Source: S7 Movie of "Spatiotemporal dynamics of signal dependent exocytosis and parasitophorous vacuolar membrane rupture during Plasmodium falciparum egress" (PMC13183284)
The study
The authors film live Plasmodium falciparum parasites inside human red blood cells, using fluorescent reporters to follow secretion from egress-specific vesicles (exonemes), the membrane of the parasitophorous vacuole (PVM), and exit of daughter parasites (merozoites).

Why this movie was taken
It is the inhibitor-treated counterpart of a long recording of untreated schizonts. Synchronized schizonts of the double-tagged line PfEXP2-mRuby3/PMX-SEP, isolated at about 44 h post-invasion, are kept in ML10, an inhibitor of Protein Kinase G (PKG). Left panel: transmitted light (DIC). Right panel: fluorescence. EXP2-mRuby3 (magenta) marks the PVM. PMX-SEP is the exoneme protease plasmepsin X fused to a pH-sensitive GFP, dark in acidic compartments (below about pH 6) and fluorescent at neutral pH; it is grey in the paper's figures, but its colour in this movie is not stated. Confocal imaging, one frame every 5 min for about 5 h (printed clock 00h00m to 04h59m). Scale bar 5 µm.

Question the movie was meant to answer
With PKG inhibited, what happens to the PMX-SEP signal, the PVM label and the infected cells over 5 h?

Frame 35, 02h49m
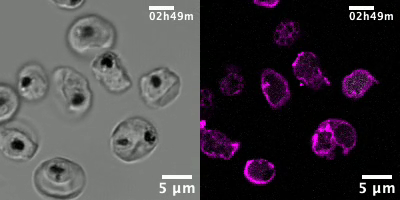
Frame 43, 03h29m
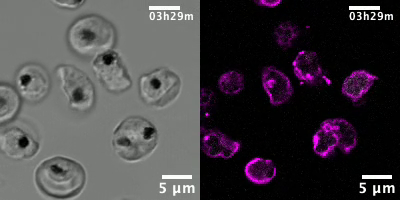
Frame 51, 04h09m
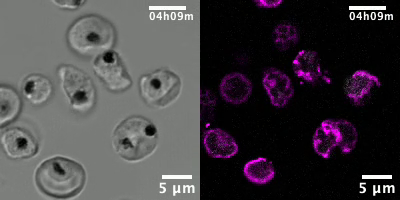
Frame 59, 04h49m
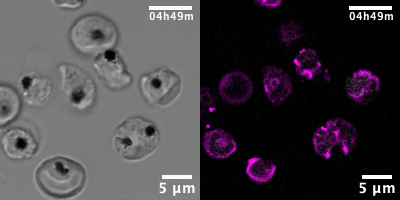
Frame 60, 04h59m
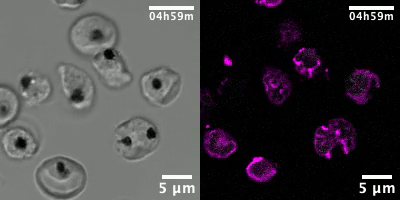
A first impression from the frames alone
EXP2 withdraws into a cap facing the clear host cytoplasm, leaving a PMX-SEP-grained side bare inside an intact host. Seen: the EXP2 rim thins on one side by about frame 42, is absent there from about frame 46, and the remaining EXP2 forms a thick cap with a tubule on the opposite side. PMX-SEP grain extends into the bare side, and the host cell stays intact. Inference: this could be a slow or stalled vacuole opening with membrane recoil, or sorting of EXP2 out of a region where vacuole and merozoite membranes adhere. It occurs in the parasite with the clearest neutral PMX-SEP, so a little protease release might weaken the membrane locally. A gap in another cell closed, so opening is not established.

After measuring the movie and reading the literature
Vacuole marker drains to one side, parasite stays
In one egress-blocked malaria parasite, a marker of the membrane around it left one side within about 45 minutes and gathered on the opposite side and in an extension into the host cell, without the parasite visibly turning or the host cell bursting; whether the membrane itself stayed closed was not tested, but rearrangement of the marker is more likely than a burst.

The tests that would settle this cannot be run: the movie has one plane, no lumen marker and no second membrane marker. What follows separates what is seen from what is inferred.

Seen, in one cell of six that could be followed: the right-hand ML10-treated schizont has a complete EXP2 rim until about frame 38. Its left side then falls from 0.98 of the remaining rim to 0.61 at frames 43-44, 0.20 at 47-48 and 0.08 at 51-55. About a quarter of the circumference, 3-4 um, is bare and stays so for about 50 minutes. The marker moves: the bare sector loses about 10.8k units, the rest gains about 8.1k, the cell total falls 5% and the neighbours 2%. DIC correlation stays at or above 0.95 and hemozoin is fixed during the change, though the cell had turned earlier. A faint EXP2 sheet enters the clear host zone from about frame 42, with faint green that could be bleed-through or leakage.

Inferred: redistribution of EXP2 is likelier than opening. In real ruptures (S4) a gap follows rounding, the label fades and merozoites leave within minutes; none of that happens here. EXP2 gaps without prompt egress also occur in a C1-treated cell and in the featured untreated cell, which closes its gap and egresses three hours later. I first leaned on two neighbours whose gaps closed, but they were turning or refocusing meanwhile (DIC correlation 0.67-0.91), so that support is weak. A stalled opening and a plane effect remain possible.

EXP2 is known to sit in um-sized patches and to be excluded from close membrane contacts (PMC7393353), and asymmetric EXP2 in segmented schizonts is described (PMC11731718). That the bare side here is such a contact is untested.

The protease idea is not supported. The grain is uniform and present from frame 1 with no step at the gap, low-SEP cells also have gaps, and a minority of ML10 cells in S6 Fig show similar grain. Whether the grain is secreted PMX is unproven; the paper reports no PMX-SEP fluorescence in this experiment.

The source does not discuss gaps under PKG block in the passages read, though its ML10 stills show partial or patchy rims. The authors told a reviewer that they cannot tell a pore from a focal-plane view. The full drain-to-cap sequence was found in none of the three other EXP2 movies. It is a single new case of known EXP2 patchiness, of modest interest, and a caution against scoring rupture from EXP2 breaks alone.

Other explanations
1. Slow or stalled PVM opening with recoil, about 20%. For: one gap, sharp cap, conserved label, extension, faint green in the host zone (unresolved), small edge retraction. Against: in S4 ruptures the gap follows rounding, the label fades and merozoites are released within minutes. Here no rounding, no widening for about 50 min, no merozoite spread. A stall under PKG block need not follow that course.

2. Optical-plane effect, about 14%: a pre-existing cap or gap moves into the section. For: one plane; cell turned before frame 37; slow DIC sharpness drift; neighbours' gaps changed as they turned. Against: DIC at least 0.95 and fixed hemozoin during the change.

3. PMX-SEP protease release weakening the membrane, about 3%. For: the brightest-SEP cell has the clearest late gap (1 cell). Against: grain is uniform and present over 3 h earlier with no step; low-SEP cells also have gaps. S6 Fig shows a minority of ML10 cells with diffuse grainy SEP, so such cells exist without known consequence.

4. Bleaching, light damage or dying cell as the sole cause, about 3%. Bleaching cannot brighten the cap; light stress or prolonged arrest could contribute.

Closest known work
Nearest: PMC7393353 (opened by passages): EXP2 covers about 50% of the vacuole surface in um-sized patches; EXP2-free stretches are close PVM-PPM contacts that hold PfNCR1. Same: EXP2 absent from long stretches of intact vacuole. Differs: not PKG-blocked schizonts; no hour-scale formation of one gap in the passages read.

PMC11731718 (opened by passages): segmented schizonts have asymmetrical EXP2-mNG; rupture is scored by an EXP2 breach with a drop of lumenal mRuby3; no clear pre-rupture leak in 213 schizonts. Differs: no slow draining, and it uses the lumen marker missing here.

PMC13183284 (source, opened). PMC7365400 (ML10) only in search results, not opened. Glushakova 2018 and Hale 2017 are cited by the papers read, but my searches did not return them, so they were not checked.

Left as new: only the timed draining of EXP2 from one side to a stable cap under PKG block, in one cell.

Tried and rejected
Bleaching or display scaling as sole cause: rejected, the rest of the cell brightens. Bulk rotation or focus jump at onset: unlikely, DIC and hemozoin nearly static. Grain-to-gap link: no temporal step. Neighbours' gap closure as proof of resealing: withdrawn, because those cells were changing orientation or focus. Soluble leak into the host: unresolved, faint green tracks the EXP2 sheet. My first crop missed the top of the cell and was redone. The automatic all-cell gap score is rough for irregular or touching cells.

